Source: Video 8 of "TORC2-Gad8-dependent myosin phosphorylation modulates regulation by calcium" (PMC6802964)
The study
The authors use biochemistry and live imaging in Schizosaccharomyces pombe to study how phosphorylation of the Myo1 neck region and calcium affect Myo1, its calmodulin light chains (Cam1 and Cam2) and the actin cytoskeleton, in growing cells and in cells going through mating, meiosis and sporulation.

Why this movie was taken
It is one of a set of four matching movies (Myo1, Cam1, Cam2 and actin), each comparing vegetative and meiotic cells. Here the cells are gfp.act1, so the grey signal is GFP-tagged actin (Act1). There is a single panel with two cells; the red arrow marks the meiotic cell and the other, unmarked cell is the vegetative one. Widefield fluorescence; each frame is a maximum projection of 13 z-slices, so depth is flattened. Stated frame rate 650 ms per frame; the file appears to repeat each image about three times. No clock or scale bar is visible in the frames supplied.

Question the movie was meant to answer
How does the GFP-actin signal behave over time in a vegetative cell and in a meiotic cell?

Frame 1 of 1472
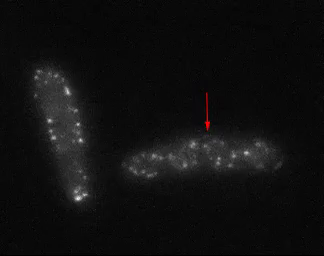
Both fission yeast cells are maintaining Arp2/3-type actin networks, but they deploy them in different places. In growing cells, branched actin assembles at endocytic sites, with Myo1, supported by its calmodulin light chains, helping to activate Arp2/3 and to generate force against the membrane. From other work, each patch builds, moves inward and disassembles within roughly 20 seconds. Tagged actin is poorly incorporated by formins, so missing cables or rings would not mean those structures are absent.

The vegetative cell has discrete GFP-Act1 patches on its cortex: a tight, bright cluster at one tip, smaller patches around the other, and more along the sides. This suggests endocytosis at both ends, strongest per area at the clustered one; the side patches may mean that polarity is shifting, perhaps around division. The haze between them is probably largely unassembled actin.

The arrowed meiotic cell instead arranges its foci in about four rounded groups in a row, some outlining ring-like contours inside the ascus. This fits four developing spores, with actin at or near the forespore membranes, placing it probably in late meiosis II or sporulation.

A single frame cannot show turnover; the movie will test whether the meiotic foci are as short-lived and motile as vegetative patches.

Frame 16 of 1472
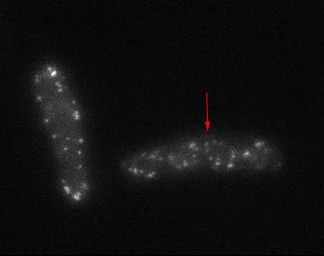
The vegetative cell is rapidly rebuilding its endocytic actin, while the meiotic cell mostly holds its foci in place. The interval is only about 3 seconds if each distinct image represents 650 ms, or about 10 if each file frame does. In that time the bright vegetative patch on one flank near the broader-spread tip fades, several side patches dim or shift, and new bright patches appear at that tip. At the opposite tip the tight cluster gives way to patches spread around the end. This fits staggered cycles of Arp2/3 assembly, inward movement and disassembly, with both tips active; my earlier ranking of the tips was only a snapshot.

In the meiotic cell, most foci keep their positions around the same presumed forespore contours, though some brighten and others dim. Their actin may therefore be exchanging subunits at anchored sites, with little of the patch travel expected of internalising vesicles. The interval is too short to establish their lifetime, and projection hides movement in depth.

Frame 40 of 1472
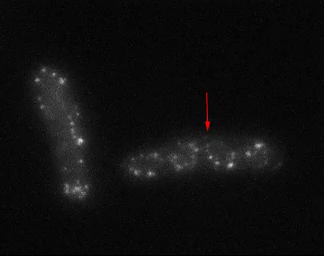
The vegetative cell continues to replace its endocytic actin, while the meiotic cell keeps much of its actin at the same sites. The interval is about 5 or 16 seconds, depending on which frame reading is right. In the vegetative cell, the brightest patch at one tip breaks up into several smaller ones. At the other tip, the arc of cortical patches becomes a looser group extending farther into the cell, as expected if coated vesicles are moving inward. A flank pair fades, while a patch nearer mid-cell gradually brightens at the end of a new row of foci. That row could be patches moving along an unlabelled formin cable, or separate sites aligned by projection.

In the meiotic cell, the brightest foci persist around the presumed spore contours, while weaker ones fade and the rings stand out more. This strengthens the case for anchored, longer-lived actin assemblies, though steady foci could still be exchanging subunits.

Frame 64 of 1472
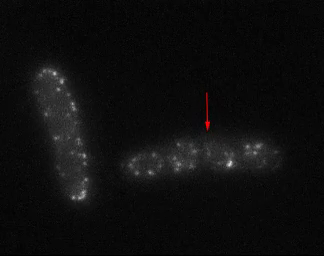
The vegetative cell replaces most of its endocytic actin over this interval, while the meiotic cell loses and gains only some foci. The bright mid-flank patch fades within about the first half of the interval, leaving small, dim patches strung along that flank. At one tip, the spread-out patches give way to an arc lining the cortex. At the other, the broad group resolves into a compact crescent on one side, probably as older patches disassemble and new Arp2/3 sites fire at the membrane.

Nearly complete replacement fits the roughly 20-second patch lifetime better if the interval is about 16 seconds rather than 5, though this is only an inference.

In the meiotic cell, two foci on the end spore's contour stay in place, and the brightest focus beside the third presumed spore persists and intensifies. Two of that focus's neighbours fade, however, so the foci are a mixture: some long-lived and apparently anchored, others transient. Both kinds could still exchange actin subunits.

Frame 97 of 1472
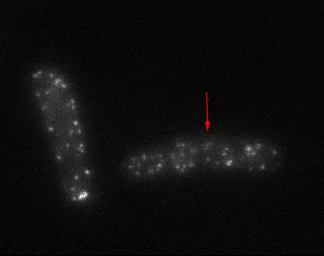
The vegetative cell completes a round of endocytic actin turnover at one tip and starts another, while the meiotic cell changes its actin slowly at mostly fixed sites. The tip's compact crescent breaks into patches spread farther into the cell and dims. An intensely bright cluster then builds at the very end late in the interval, probably several new Arp2/3 sites firing close together. A flank patch near that tip brightens and fades within about half the interval: roughly 3 to 4 seconds if images are repeated, or about 10 if they are not. The longer value fits known patch lifetimes better.

In the meiotic cell, the brightest focus beside the third presumed spore persists but weakens. The end spore's two foci stay put while gradually dimming. A focus in the opposite end group brightens and holds, and another appears at that end and remains. Because some sites gain actin as others lose it, bleaching alone cannot explain the changes; slow local assembly and disassembly probably can.

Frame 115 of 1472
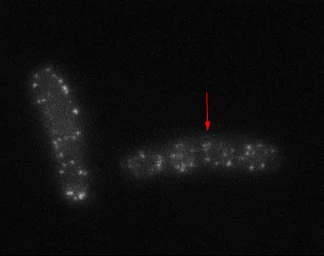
The vegetative cell keeps recycling its endocytic actin and, late in the interval (about 4 or 12 seconds), forms a new row across its middle. The intense tip cluster resolves into several patches spread around that end, as if neighbouring sites were disassembling while others fired. At the opposite end, patches brighten along one flank. A patch near the first tip remains through the interval, gradually resolving into a pair and dimming.

The mid-cell row appears as weak dots joining brighter patches on both flanks. It could be actin recruited to a division site, patches moving along a cable, or separate sites aligned by projection; only persistence or tightening would support a ring.

In the meiotic cell, the four groups hold while actin is redistributed among foci. The presumed spore nearest the vegetative cell loses foci at its outer end and gathers them on the side facing its neighbour. The focus that had brightened in the far group weakens, as does the long-lived one beside the third presumed spore, but that spore's opposite side gains actin. This supports slow exchange between sites on the same group rather than inward patch travel.

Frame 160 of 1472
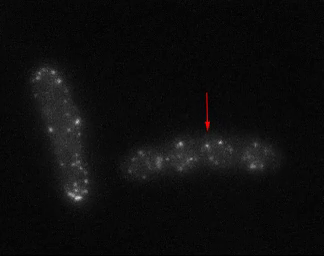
The vegetative cell runs through another cycle of endocytic actin, and its mid-cell row proves not to be a division ring. Within the first third of the interval (about 10 seconds in all, or 29 if images are not repeated), the row breaks into separate flank patches and disperses instead of tightening. Transient patches, aligned by chance or along a cable, explain it better. The tip with the dense cluster thins, then fires an intense focus that gives way to a crescent at the cell end; the opposite tip empties and refills with a cortical arc. Both poles therefore reuse the same membrane zones, probably because polarity factors keep concentrating new endocytic sites there.

The meiotic cell again remodels more slowly. In the spore farthest from the vegetative cell, foci on one side fade while a patch on the other strengthens and persists. A neighbouring spore retains one focus throughout as another brightens nearby. Individual foci are therefore not permanent, but the presumed spore-associated pattern outlasts them, consistent with local actin turnover.

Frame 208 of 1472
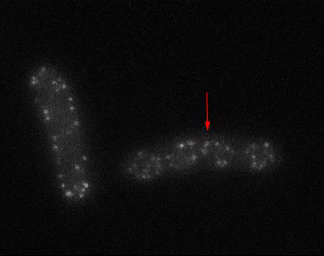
The vegetative cell completes another cycle of endocytic actin at both poles in about 10 seconds, or 31 if images are not repeated. At one tip, the crescent splits into clusters on either side; one flares and then fades before new patches refill the end. The opposite tip concentrates its patches and then disperses them, leaving the extreme end sparse. A bright mid-flank patch disappears within the first third, and small patches later line both flanks. Endocytic sites are therefore still firing outside the poles, without a lasting mid-cell band.

The meiotic cell shifts actin between sites on the same presumed spore contours. In the arrowed spore, the two foci held earlier weaken in the second half, while a pair builds on the opposite side and stays. The neighbour nearer the vegetative cell keeps its brightest focus throughout and gains another beside it. The farthest spore loses its bright basal patch, and several foci spread around its contour. Local disassembly and reassembly probably explain this, although slight rotation of a spore could contribute.

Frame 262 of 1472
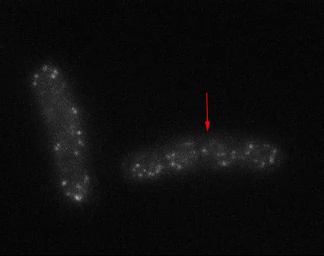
The vegetative cell keeps recycling endocytic actin, and more of it now comes from the flanks. On the flank away from the meiotic cell, a patch group near mid-cell appears faintly, brightens strongly and largely fades over about the second half of the interval (about 6 seconds, or 18 if images are not repeated). The longer value again fits known patch lifetimes better. As that group declines, patches line the opposite flank, while both tips keep firing. Faint mid-cell rows come and go without forming a band, so division remains unsupported.

In the meiotic cell, even long-lived foci are replaced: the spore between the arrowed one and the end nearest the vegetative cell gradually loses its bright focus, while new foci build on its opposite side. The nearest spore gathers foci along one side and holds them. "Anchored" therefore describes the spore-associated zone better than any single focus. Slow, local Arp2/3 assembly is probable, though spore rotation could contribute. Foci also appear between the arrowed and farthest spores, perhaps from contour shifts or actin in the ascus cytoplasm.

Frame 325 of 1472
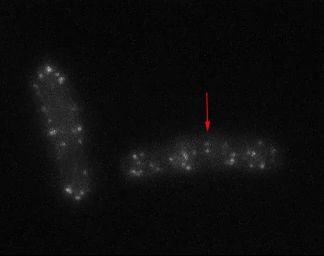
The vegetative cell goes through several rounds of endocytic actin assembly while the meiotic cell slowly changes which sites hold actin (about 14 seconds, or 41 if images are not repeated). One vegetative tip flares, splits into clusters on either side of the end, dims and refills; the other moves its brightest actin from side to side before re-forming an arc. A patch on the flank away from the meiotic cell brightens and is gone within about half the interval, again favouring the longer timing. Bright patches appear late on opposite flanks at mid-cell, but earlier alignments dispersed, so they are weak evidence for a ring.

In the meiotic cell, the nearest presumed spore replaces a row along one side with two groups on opposite sides, which hold through the second half. The farthest spore loses a long-held outer focus late while its inner and basal foci strengthen. Actin sites therefore switch over longer periods than vegetative patches turn over, probably through local disassembly and renewed Arp2/3 nucleation, although spore rotation remains possible.

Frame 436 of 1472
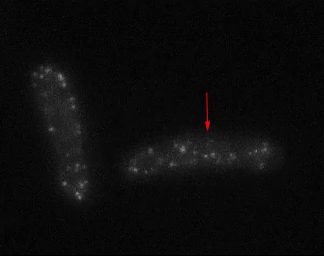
The vegetative cell changes which poles and flanks fire endocytic actin within a few seconds, while the meiotic cell reshapes its spore-associated pattern more slowly (about 24 seconds in all, or 72 if images are not repeated). The paired mid-cell patches vanish within the first sixth, leaving the flanks nearly bare while both tips stay active. New patches then line both flanks, cluster first on one and then on the other, and mostly disappear. This argues against a ring and fits short, staggered Arp2/3 bursts at separate sites.

In the meiotic cell, the presumed spore second from the vegetative cell builds an intense focus past mid-interval that weakens but persists to the end. The nearest group changes from a compact ring to a wider, sparser oval, and the farthest from a ring to a row with a basal focus. Such shifts mean that my "fixed contours" was too strong: actin is probably reassembling at new sites, but spore rotation or movement in depth could contribute.

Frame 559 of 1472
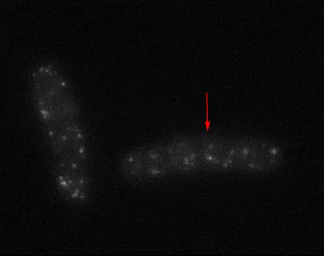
The vegetative cell shifts its endocytic actin among both poles and the flanks, while the meiotic cell reorganises its actin over longer periods (about 27 seconds, or 80 if images are not repeated). Within the first third, vegetative patches spread along both flanks through mid-cell, then thin out. The tip nearer the meiotic cell later fills with a ring of patches around one intense focus, while the opposite tip dims by the end. Changing numbers of Arp2/3 sites firing in each zone explain this better than a lasting change of polarity.

In the meiotic cell, the arrowed spore keeps a bright focus at about the same place throughout, so some sites outlast several vegetative patch cycles. The neighbouring spore's intense focus persists past mid-interval before fading, and the nearest spore loses most foci on its outer side. The farthest group's arc disperses as a focus builds at the extreme end and stays, on the spore's outer edge or the ascus cortex. This gain, like continued vegetative firing, argues against bleaching alone.

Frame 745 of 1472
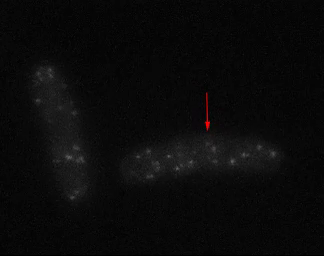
The vegetative cell keeps cycling endocytic actin between its poles and flanks, while the meiotic cell holds some sites longer (about 40 seconds, or 121 if images are not repeated). The tip nearer the meiotic cell stays heavily loaded for the first third, then thins to a cortical arc and finally a sparse remnant. Bright foci flare on opposite flanks and each fades quickly. By the end, patches form a row across the cell, but it lies well toward that tip, whereas fission yeast normally divides near the middle. Endocytic patches aligned by chance or along a cable therefore seem likelier than a ring.

In the meiotic cell, the arrowed spore's long-held focus is lost within the first third; actin later gathers on the opposite side and persists there. Its neighbour builds a bright focus that holds through mid-interval before dispersing, outlasting those vegetative flank flares. The extreme-end zone retains actin throughout, though perhaps through successive assemblies. Both cells end dimmer, so bleaching may contribute, but newly built foci still indicate ongoing nucleation.

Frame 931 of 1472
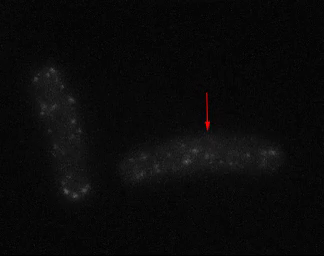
The vegetative cell keeps recycling endocytic actin, and the off-centre row disperses into separate patches within the first sixth of the interval (about 40 seconds in all, or 121 if images are not repeated), confirming that it was not a ring. The tip nearer the meiotic cell refills, splits into clusters on either side, then rebuilds an arc around the cell end. The opposite tip flares, spreads and forms another arc. Flank patches appear and vanish in between, so the poles remain recurrent Arp2/3 zones without monopolising endocytosis.

In the meiotic cell, the bright focus beyond the arrowed spore holds in place for about half the interval and then disappears. Another appears in the first third on the arrowed spore's side facing away from the arrow, stays at that point while it brightens and dims, and is fading by the end. It lasts roughly 28 seconds, or 85 on the slower timing, several times as long as a typical vegetative patch, so long-lived or repeatedly renewed assembly at one site remains probable. The middle groups now merge along the ascus, so assigning foci to individual spores is less secure there. Bleaching probably adds to the dimming in both cells.

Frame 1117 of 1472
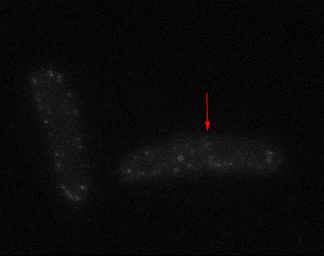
The vegetative cell keeps recycling its endocytic actin through repeated Arp2/3 bursts in the same polar zones (about 40 seconds, or 121 if images are not repeated). The tip nearer the meiotic cell goes from an arc to a ring, collapses to a compact focus, splits into clusters on either side, then passes through another end cluster and ring to a one-sided arc. The opposite tip nearly empties as flank patches flare beside it, then refills by mid-interval. Patches also recur on the flank facing the meiotic cell, probably as successive endocytic events.

In the meiotic cell, the central pair fades gradually by mid-interval and the far end loses its foci soon after. A central focus then builds and stays at one place for about the last two-fifths (roughly 16 or 47 seconds), another holds at the end nearer the vegetative cell, and the far end regains actin. Several meiotic foci therefore still outlast vegetative patches several-fold: the contrast in turnover persists although both cells are dimmer, probably from bleaching. Foci no longer resolve the middle groups, but those at the two ends still lie around rounded zones darker than the surrounding haze, probably spores. Four spores thus remain possible but cannot be counted from actin alone.

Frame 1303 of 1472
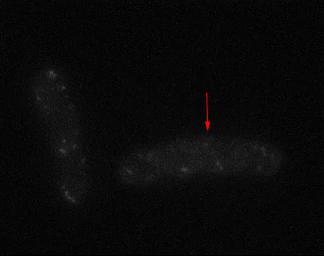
The vegetative cell keeps recycling endocytic actin while meiotic sites again last longer (about 40 seconds, or 121 if images are not repeated). Its tip nearer the meiotic cell changes from an arc to a compact pair and a loose ring, thins, then forms a bright cluster on one side and ends as an arc on the other. The opposite tip carries a ring of patches, loses most of them and refocuses at the end. A bright patch on the flank facing the meiotic cell holds briefly, then gives way to a row along that flank. The late mid-cell trio is too small and brief to suggest a ring.

In the meiotic cell, the focus at the end nearer the vegetative cell dims and brightens again but keeps its place throughout. A focus between the arrow and that end appears past mid-interval and stays. A curved row of foci opposite the arrow lasts for about the first third before dispersing, and the far end loses its pair but builds a group on the arrow side that persists while weakening. Long-lived actin assemblies could do this, as could repeated Arp2/3 assembly at the same sites. Continued dimming in both cells still probably includes bleaching.

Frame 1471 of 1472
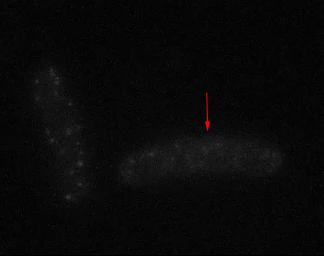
The vegetative cell is still running endocytic actin cycles at the end of the movie, and its mid-cell trio fades within the first sixth of the interval (about 36 seconds, or 109 if images are not repeated), so no ring formed there. The tip nearer the meiotic cell breaks its crescent into separate patches, shifts actin to one side, then fires again at the end; the opposite tip stays active, and patches finally line both flanks.

In the meiotic cell, the focus at the end nearer the vegetative cell stays in place for almost the whole interval. The focus between the arrow and that end fades by mid-interval, as another, closer to that end on the arrow side, appears and holds to the finish. The central focus opposite the arrow weakens but lingers until late.

Across the movie, vegetative patches typically stay detectable for about 6 images (4 or 12 seconds) and recur in polar zones, whereas early meiotic foci typically last about 25 (16 or 49 seconds) and move much less. The meiotic pattern still takes about four times as long to turn over at the end as at the start. Longer-lived or repeated Arp2/3 assembly probably explains this, but what these foci do cannot be read from actin alone.

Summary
Both cells repeatedly assemble and disassemble actin, probably through Arp2/3 nucleation, which Myo1 helps activate in other work. The movie lasts about 5.3 minutes if images are repeated three times, or about 16 if not (times below in that order).

The vegetative cell keeps replacing cortical GFP-Act1 patches, as expected for endocytosis. A typical patch stays detectable for about 4 or 12 seconds; the longer value fits the roughly 20-second lifetimes known for actin in endocytic patches better (PMC6977972). Both poles empty and refill throughout, with flank bursts in between. Mid-cell rows disperse, so no division ring forms.

The meiotic cell starts with foci in about four rounded groups, possibly spores. Early foci typically last about 16 or 49 seconds, hold position through several vegetative cycles, and are then replaced at other sites, often on the same group. From about frame 745 (161 or 484 seconds) the middle groups merge, while foci still lie around rounded zones at both ends. Both cells dim: their focal signal falls in parallel to about a quarter, as bleaching would produce, yet new foci show that assembly continues.

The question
Vegetative GFP-actin forms short-lived, mobile cortical patches that recur at both tips and along the flanks. Meiotic GFP-actin forms foci within the ascus that are longer-lived and much less mobile, with slow exchange between sites. The movie answers this for these two cells. The meiotic pattern takes about four times as long to turn over as the vegetative one, and this ratio is the same in every fifth of the movie, including the dim frames 1201–1471. Frames 1–97 show it best by eye; single foci holding through frames 805–931 and 1045–1117 show it later. One cell of each type, uncertain timing and flattened depth prevent a general conclusion or exact lifetimes in seconds. Myo1's role is not tested.

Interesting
1. The meiotic cell's haze fades less than the vegetative cell's (to about 44% against 28%), while its foci fade no faster. By frames 1117–1471 the rounded zones at both ends are darker than the surrounding ascus, whereas the groups began at least as bright as the gaps. Unassembled actin could lie outside the spores, but autofluorescence that does not bleach could look the same. Confidence is low. Test with an untagged ascus, a forespore-membrane marker such as Psy1 and lower light doses.

2. Meiotic foci outlast vegetative patches yet are eventually replaced elsewhere on the same group. They may be stalled endocytic sites, repeated firing at one site, or a separate actin structure; other work describes a meiotic actin ring at the leading edge of each forespore membrane (PMC5312105), but no closing ring is seen here. I am confident of the persistence, not of its cause. FRAP, a coat marker such as End4, and acute Arp2/3 inhibition with CK-666 would distinguish these.

3. The vegetative tips and flanks each rise and fall, but largely independently: over the whole movie the totals at the two tips show no inverse relation, and neither shows a regular rhythm. This gives no support for strong competition for actin or for regular Cdc42 oscillations driving patch number; weak coupling could be missed. Confidence is moderate for this cell. Image CRIB, an active-Cdc42 reporter, with a patch marker and cross-correlate the zones in many cells.

